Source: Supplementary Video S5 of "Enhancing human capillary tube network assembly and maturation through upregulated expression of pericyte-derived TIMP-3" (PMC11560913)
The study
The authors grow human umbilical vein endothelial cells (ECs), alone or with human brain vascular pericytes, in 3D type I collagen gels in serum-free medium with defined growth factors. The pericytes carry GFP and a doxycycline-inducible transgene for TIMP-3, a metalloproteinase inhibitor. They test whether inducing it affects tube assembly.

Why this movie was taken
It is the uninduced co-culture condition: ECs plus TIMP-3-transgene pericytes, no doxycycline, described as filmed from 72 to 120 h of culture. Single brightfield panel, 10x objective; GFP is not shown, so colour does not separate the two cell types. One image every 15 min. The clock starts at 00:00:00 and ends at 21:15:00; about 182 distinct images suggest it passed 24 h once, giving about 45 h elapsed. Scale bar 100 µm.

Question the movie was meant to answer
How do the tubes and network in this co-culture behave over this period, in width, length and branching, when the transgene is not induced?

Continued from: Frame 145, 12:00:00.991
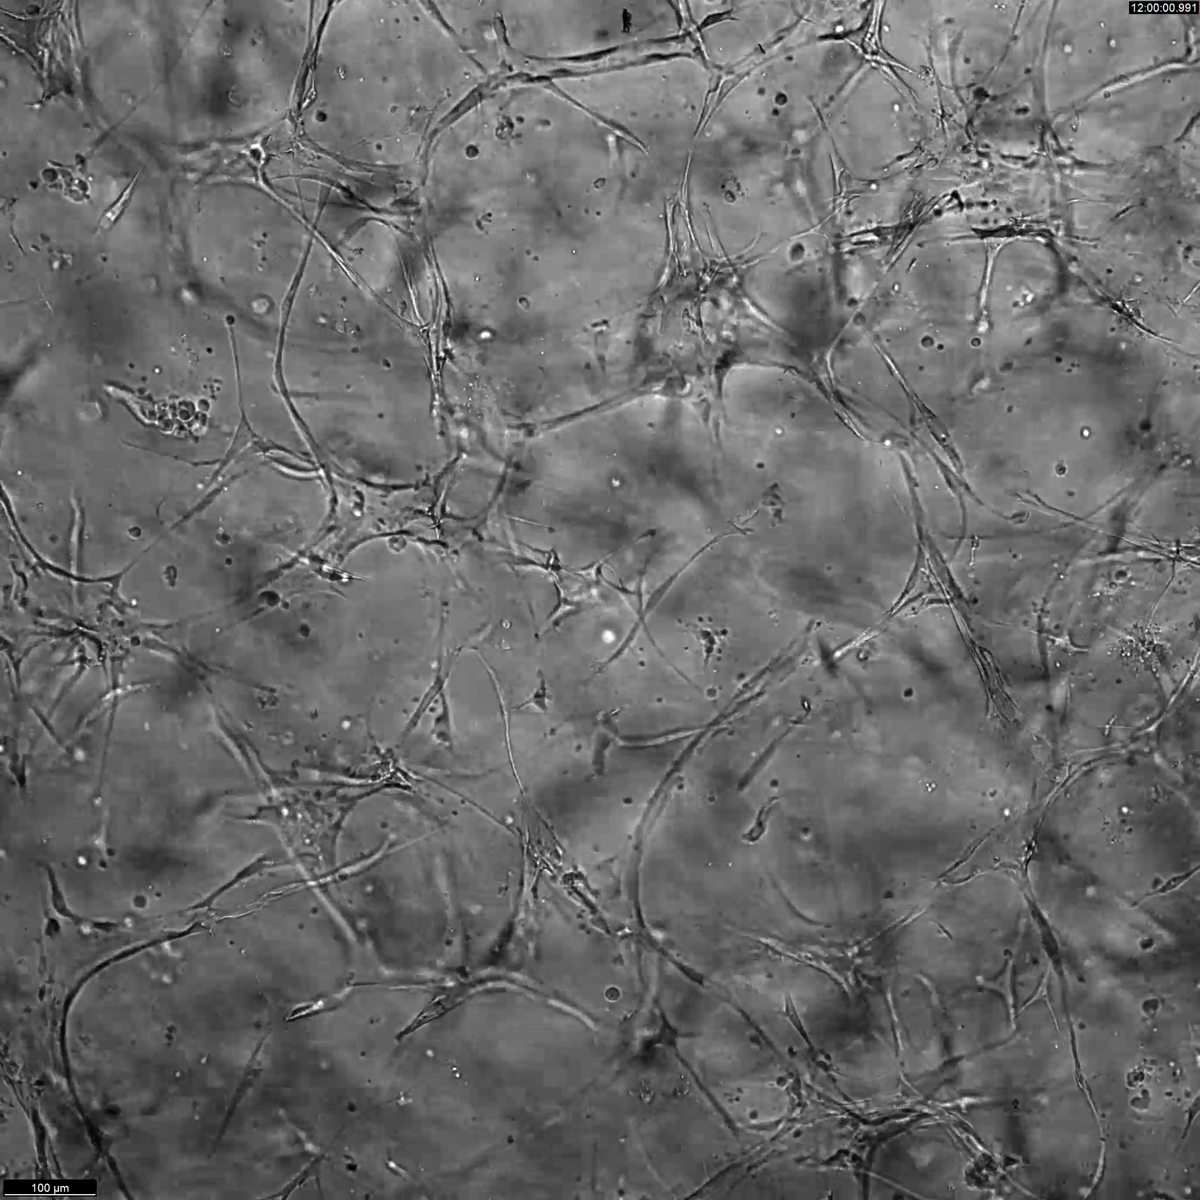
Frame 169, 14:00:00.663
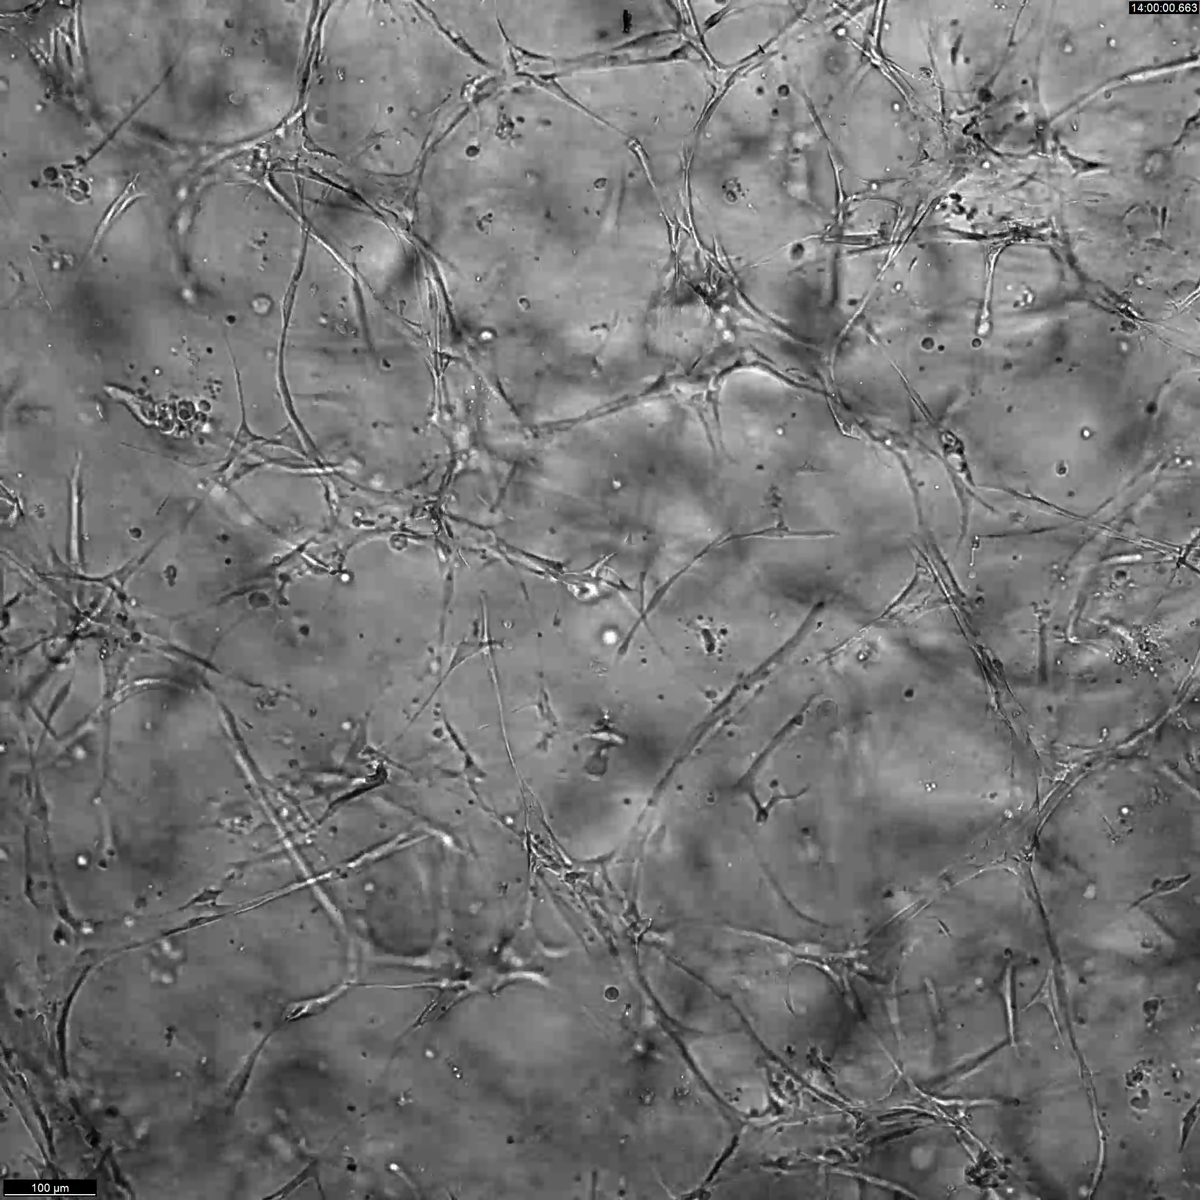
The network is in a repair-like phase, making contacts in some places and pruning others. The long tube on the right, which had frayed at its lower end, can again be traced as a thin cord to the lower junction. Its loss at 12:00 was therefore reversible, or partly a focus effect. On the strand beside it, a cell shifts a little downward and becomes compact by 13:30. It keeps a free process of its own, while the forked end of a neighbouring cord bridges the last 30 µm or so to the cell's lower pole by 14:00. The cord's end probably protrudes toward the cell; either could be endothelial or a pericyte. A branch of the upper tube likewise meets the cell cluster at the upper central hub.

Near the centre, a free cord end turns aside at a granular cluster and extends a thin process about 70 µm, steadily over the two hours, probably probing the collagen by protrusion and traction. Meanwhile the central tube loses its side arm by about 13:00 and a blind branch below it shortens, probably by retraction after weak adhesion. Segments straighten but do not generally widen; brightfield cannot show whether the new links carry lumens.

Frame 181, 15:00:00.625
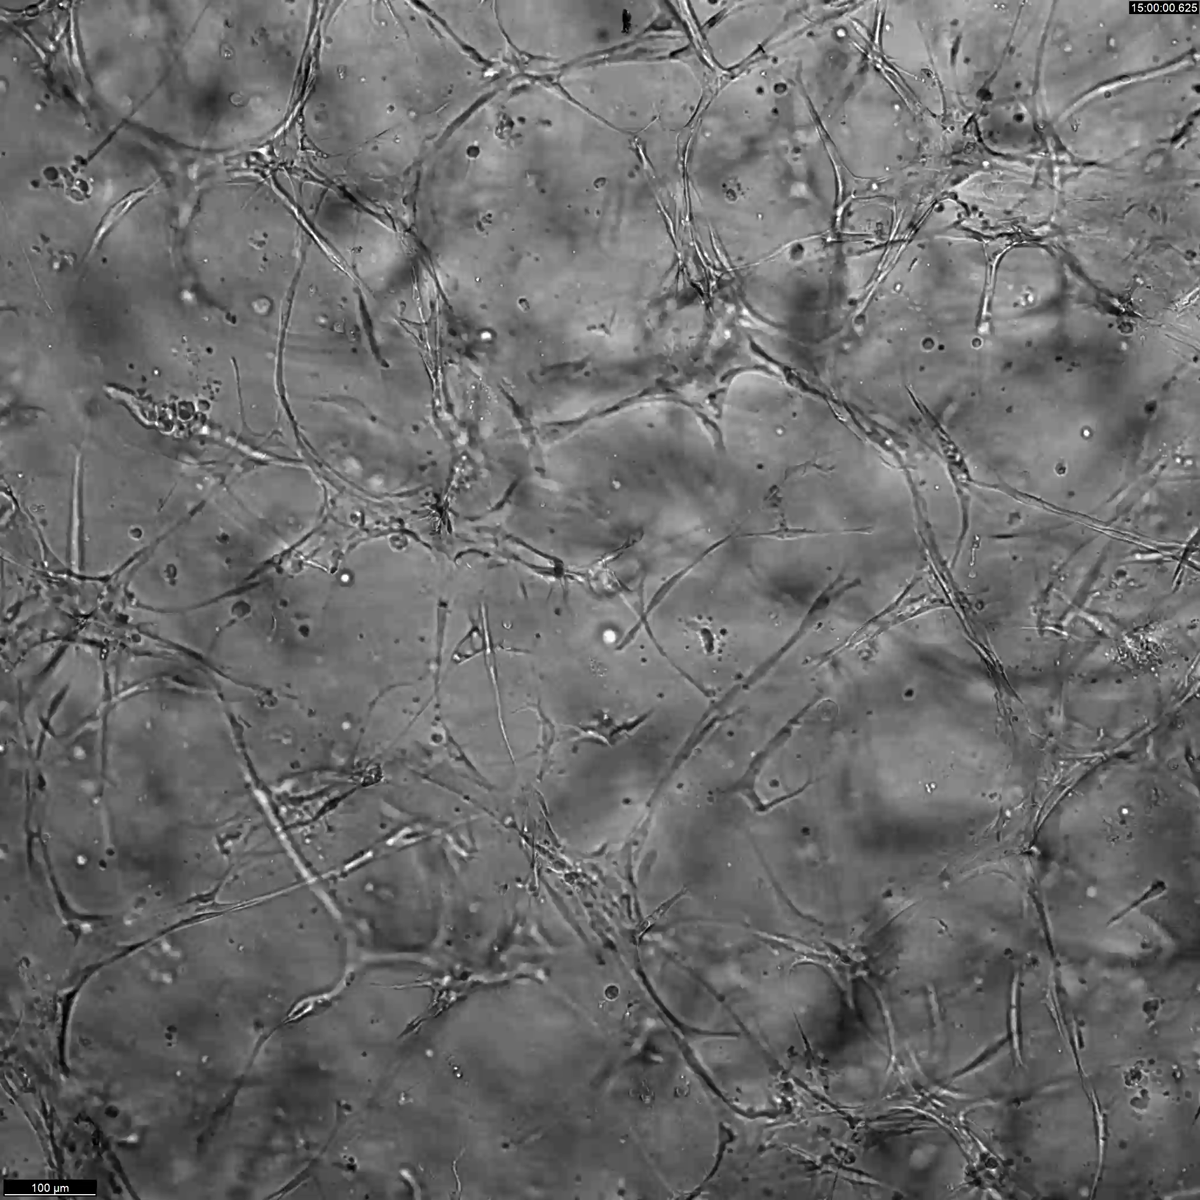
The network keeps trading weak links for straighter main paths. The branch descending from the upper right to the tube just below the upper central hub detaches and now ends short of it. With that side pull gone, the tube loses its kink and runs more directly from the hub, as expected if contractile cells hold the branches under tension.

The compact cell on the right-hand strand elongates slightly while its body stays within a few micrometres of its place; its upper trailing process ends in a free point that withdraws about 30 µm toward it. This is probably rear release and shortening, whether the cell is endothelial or a pericyte. Its downward contact persists, and the bridge to the neighbouring cord straightens.

The free cord near the centre advances steadily by another 40 µm or so. A thin process from the neighbouring cell cluster to the central tube sharpens by about 14:30, but it already lay along this line at 12:00, so this is probably a focus change rather than a new contact. The long right-hand tube frays again above its lower junction, so its recovery looks insecure. Main tubes remain narrow, and the bridges cannot be called lumenized.

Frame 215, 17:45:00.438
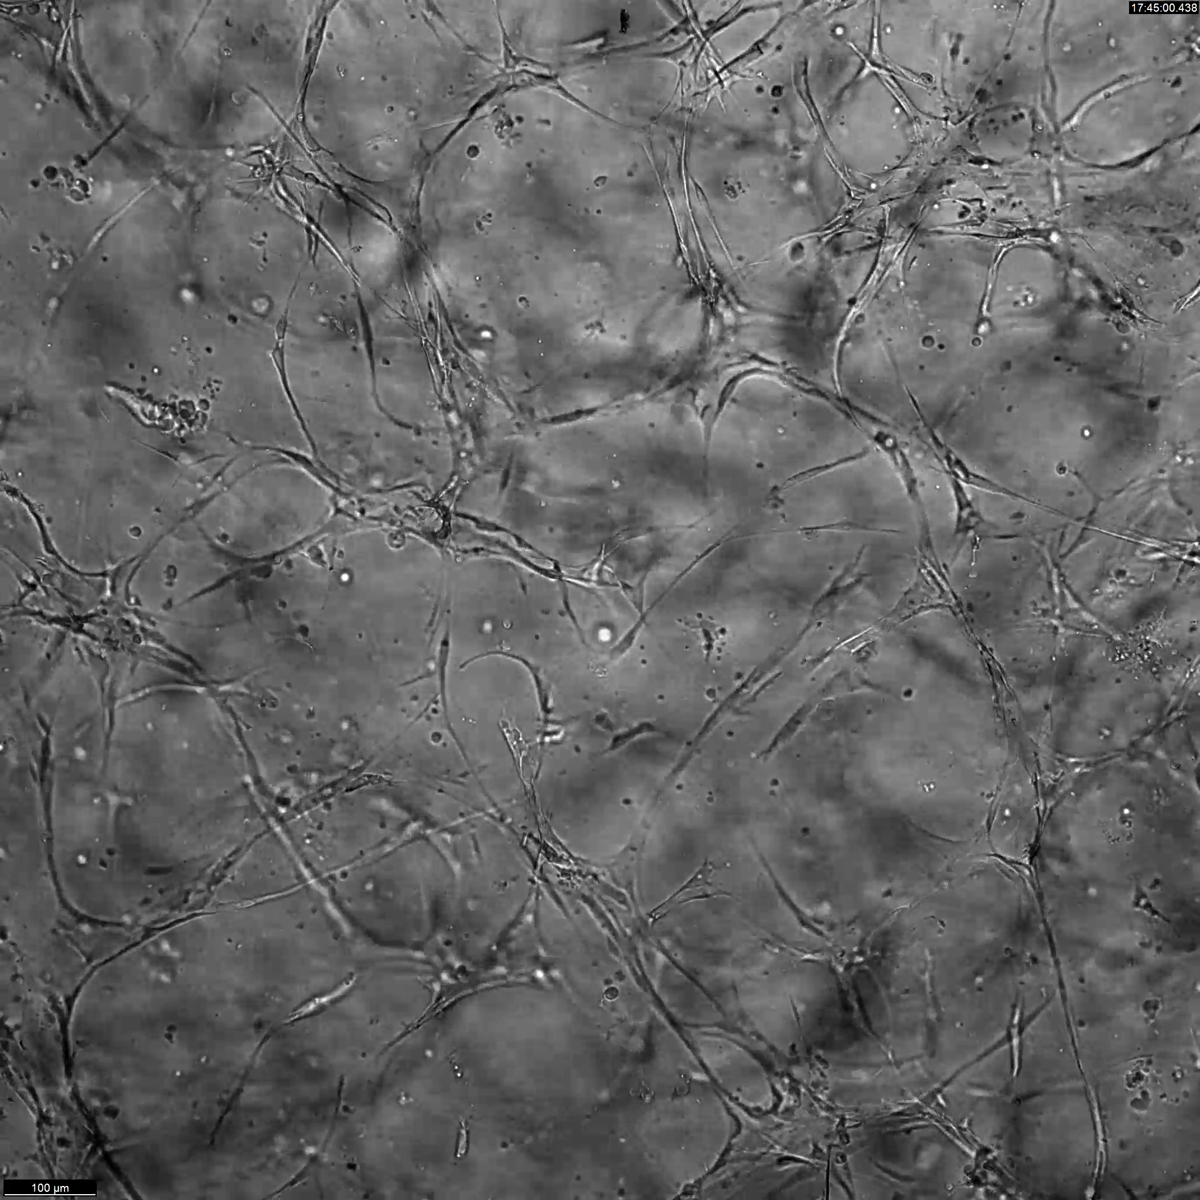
The network is again repairing some links while shedding others, so detachment here is not the end of a branch. The branch from the upper right that had let go re-contacts the tube below the upper central hub by about 15:45, then firms up into a smooth, curved cord by 16:45 and persists. Its tip was probably still alive and protrusive, re-adhering to a neighbouring tube. The long right-hand tube can also be traced to its lower junction again, so my view of its recovery as insecure was too pessimistic, although focus may contribute.

On the adjacent strand, the compact cell loses its downward contact by about 16:45 and retracts to a broad foot, probably through contraction after weak adhesion. The free cord near the centre reaches the long tube's side by about 17:15 as a fine thread. Left of the hub, a blind cord extends a thin process roughly 80 µm to a neighbouring cord. The upper-left tube changes partner: its link to the granular cluster gives way by about 16:30 to a smooth arc reaching the spiky cell cluster at the left margin. Surviving tubes remain slender; brightfield cannot show whether new links are open or which cell type built them.

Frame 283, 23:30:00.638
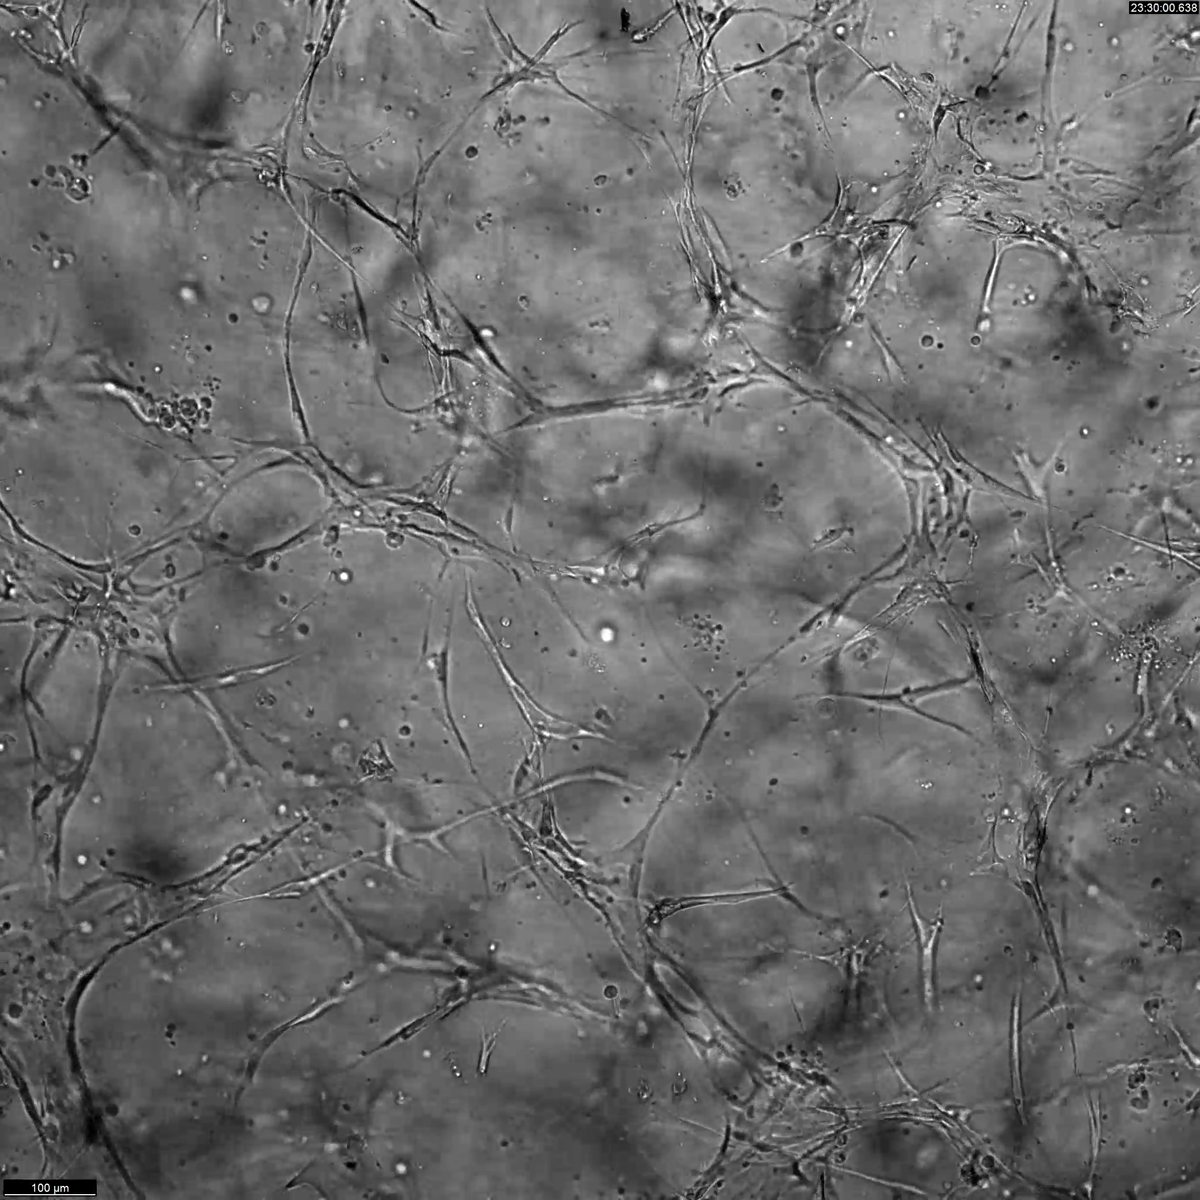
The network is consolidating onto fewer, sturdier paths while weakly held branches are withdrawn. The thin link left of the upper central hub strengthens over several hours into a straight, two-edged segment that fuses with the descending cord at a clean Y-junction by 23:30. Added cells, tension or lumen opening could each explain this, and brightfield cannot separate them. The central cord becomes one continuous curve running up to the right-hand bundle, where neighbouring cords have drawn together, probably by contraction. From the lower central tube, a slender cord climbs well over 100 µm toward the cluster above.

Losses match these gains. The small sprout under the hub shortens after about 20:45 to a foot and a thread; the thread still meets a process from the cluster below at about 22:15–22:45, then is lost as the foot merges into the smoother tube wall. The upper-right branch lets go again by about 19:30 and retracts, so the re-contact I called persistent was temporary. The free cord in the central collagen parts from its base by about 20:00 and shrinks to a small spiky remnant. The long right-hand tube thins in its lowest stretch, and the lower-left tube has a gap. Regression is likely, though part may be out of focus.

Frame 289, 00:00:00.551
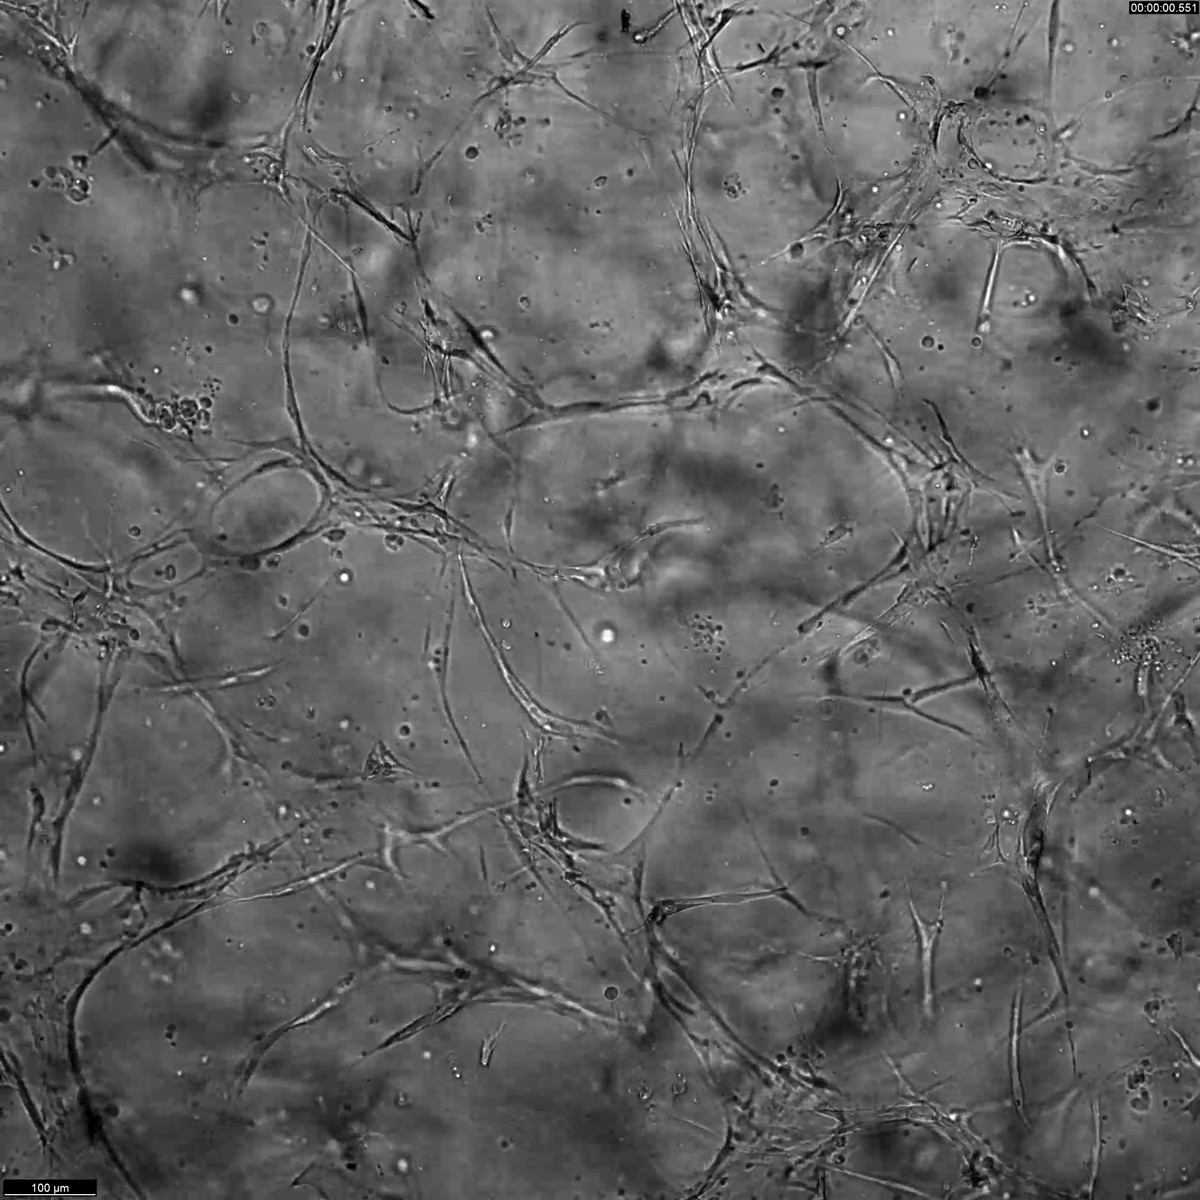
The network loosens slightly just where it had looked most consolidated, mostly as an abrupt change by 23:45. The central cord below the right-hand bundle drops to a faint thread, leaving a sturdier stump above it, while its lower part swings toward the neighbouring arched cell. Cells could have slackened or pulled apart there under contractile load, but many structures change sharpness together, so a focal shift could also hide a surviving link; the continuous curve I described is less secure than I suggested.

By 00:00, individual cells beside the bundle are visibly active: one extends a slender process upward, and the forked cell to its right loses its fine terminal processes and looks smoother. This probably reflects protrusion and retraction during migration, by endothelial cells or pericytes.

The straight segment left of the upper central hub persists, although its hub end becomes kinked. The pale gap in the lower central tube narrows, giving no support for sustained lumen widening.

